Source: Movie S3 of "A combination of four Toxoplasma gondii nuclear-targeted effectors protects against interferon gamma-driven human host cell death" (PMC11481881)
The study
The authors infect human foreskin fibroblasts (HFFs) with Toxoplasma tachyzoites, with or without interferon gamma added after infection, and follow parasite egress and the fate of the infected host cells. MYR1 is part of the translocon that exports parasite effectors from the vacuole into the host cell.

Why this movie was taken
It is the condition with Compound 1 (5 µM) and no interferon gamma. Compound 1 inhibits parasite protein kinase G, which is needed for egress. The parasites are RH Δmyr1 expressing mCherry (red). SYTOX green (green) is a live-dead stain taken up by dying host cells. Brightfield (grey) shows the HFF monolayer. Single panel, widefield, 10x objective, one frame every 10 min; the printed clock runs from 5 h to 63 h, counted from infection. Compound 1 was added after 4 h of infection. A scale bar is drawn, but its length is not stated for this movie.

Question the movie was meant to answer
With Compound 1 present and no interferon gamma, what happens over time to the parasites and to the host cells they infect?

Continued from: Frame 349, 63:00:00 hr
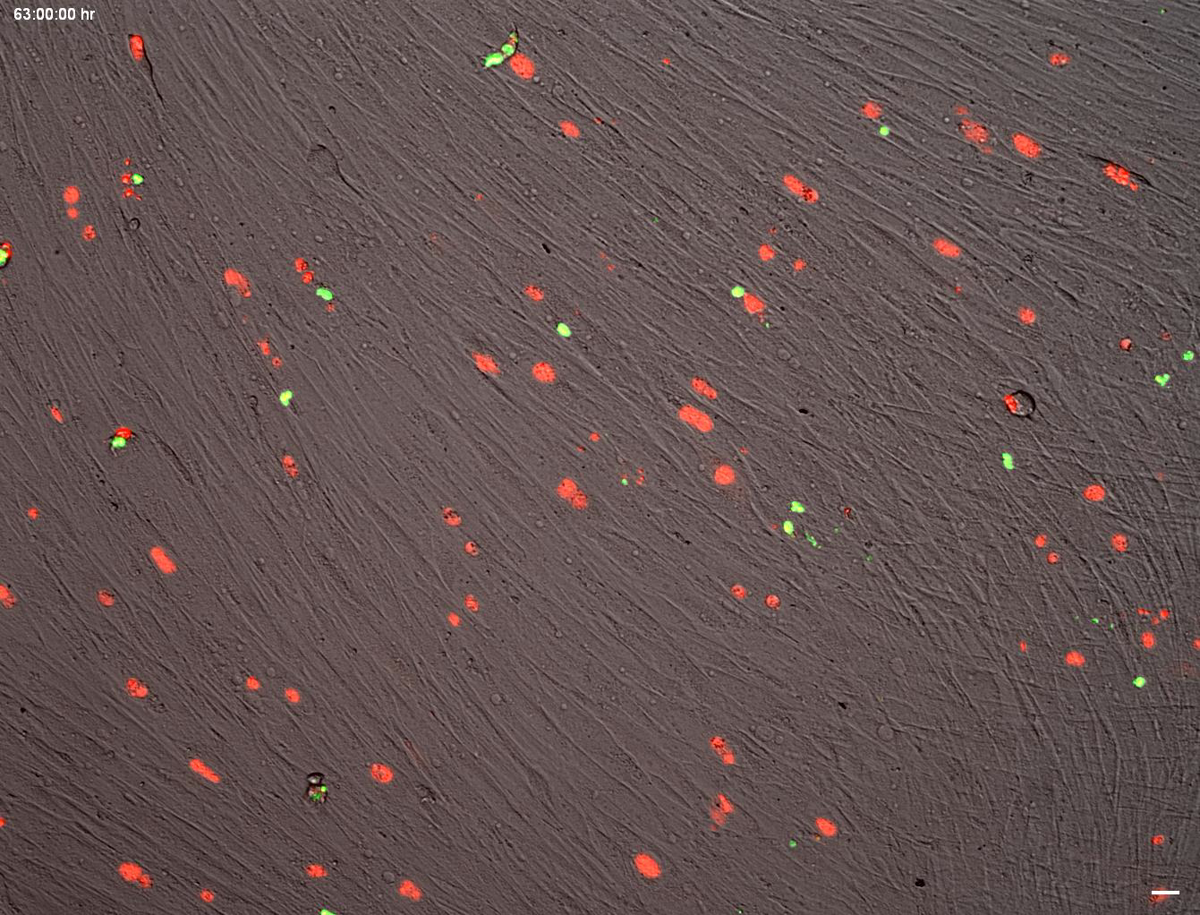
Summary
*Toxoplasma* tachyzoites divide inside a parasitophorous vacuole and normally use protein kinase G to leave and reinvade. Under Compound 1, broods stayed where they grew. At 5:00, small mCherry-positive vacuoles lay scattered through a confluent fibroblast monolayer. By 23:20 most were larger and rounder, and by 44:50 many were plump ovals. Total mCherry area roughly doubled by 19:40, nearly doubled again by 44:50, then levelled off, while the number of vacuoles stayed at about 90. Crawling fibroblasts probably carried the vacuoles slowly; a few small, non-growing mCherry bodies travelled faster.

Host death was asynchronous. The first SYTOX signal beside a compacted vacuole appeared at 20:50, and deaths became more frequent from about 35:00. Several hosts contracted around their broods before SYTOX entered, and at least four ballooned around the time of membrane failure (49:30, 59:00, 60:40 and 61:20), suggesting lysis. SYTOX usually appeared beside mCherry first, probably in the host nucleus. In some dead hosts the parasites later fragmented, lost mCherry or became SYTOX-positive in place, so they apparently could not use host collapse to spread. At 63:00, most broods remained in spread, SYTOX-negative fibroblasts within a largely continuous monolayer.

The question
With Compound 1 and no interferon gamma, most parasites grow but stay confined, and most infected hosts survive to 63:00. A growing minority contract and die individually, and some of their parasites also die. Frames 5:00, 23:20 and 44:50 show growth in place; 58:40 and 63:00 show retention alongside dying hosts.

The companion movies make the answer clearer. Without Compound 1, the same parasites begin to scatter at about 21 hours, many have done so by 33 hours, and repeated rounds of infection cover much of the monolayer by 48 hours. With Compound 1 plus interferon gamma, about half of the mCherry-positive objects have SYTOX close by at 62:30, against about one in ten here, and most of the rest have shrunk. Blocking egress thus holds the brood in its host, and interferon gamma greatly increases host death and parasite loss. Each condition is one field, and SYTOX near mCherry is only a rough count. The abrupt loss at 60:40 is probably host lysis, but 10x cannot resolve single parasites. With no uninfected or MYR1-positive control among these movies, infection, drug and MYR1 loss cannot be separated as causes of the residual death.

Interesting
1. Contraction precedes SYTOX by very different times: about 40 minutes in two hosts (from 35:00 and 45:30), two hours in one and four in another, and nine to ten hours for two dense bodies. Several cells swell around the time SYTOX enters, some just before it. This could be a regulated death programme ending in lysis, or mechanical detachment followed by leakage. The order is fairly certain, the mechanism is not. Test with caspase, RIPK1 or gasdermin inhibition, and annexin V imaging.

2. Vacuole growth is slower than in untreated cells from the first half-day, with total mCherry area about half as large by 20 hours, and almost stops after about 45 hours. Loss of protein kinase G alone does not slow replication (PMC5414004), but Compound 1 is reported to reduce division and promote bradyzoite features through the fibroblast (PMC5507683), so an off-target or host effect is likely; crowding or nutrient limits could add to it. Confidence is good for slowing and low for cause, since area is only a proxy for parasite number. Test with parasite counts at high magnification, EdU incorporation, a drug-resistant kinase mutant, and BAG1 and cyst-wall lectin staining.

3. A few small vacuoles lose their mCherry within about ten minutes, with SYTOX appearing nearby only afterwards, as at 27:50 to 28:00, 34:00 and 52:50. Parasite lysis just before or together with host failure would fit, and clearance inside a living host is possible where no host nucleus stains. Confidence is moderate for the order and low for cause, because detachment might mimic it. Test with faster imaging, z-stacks, a vacuole-membrane marker, and ubiquitin or LC3 reporters.

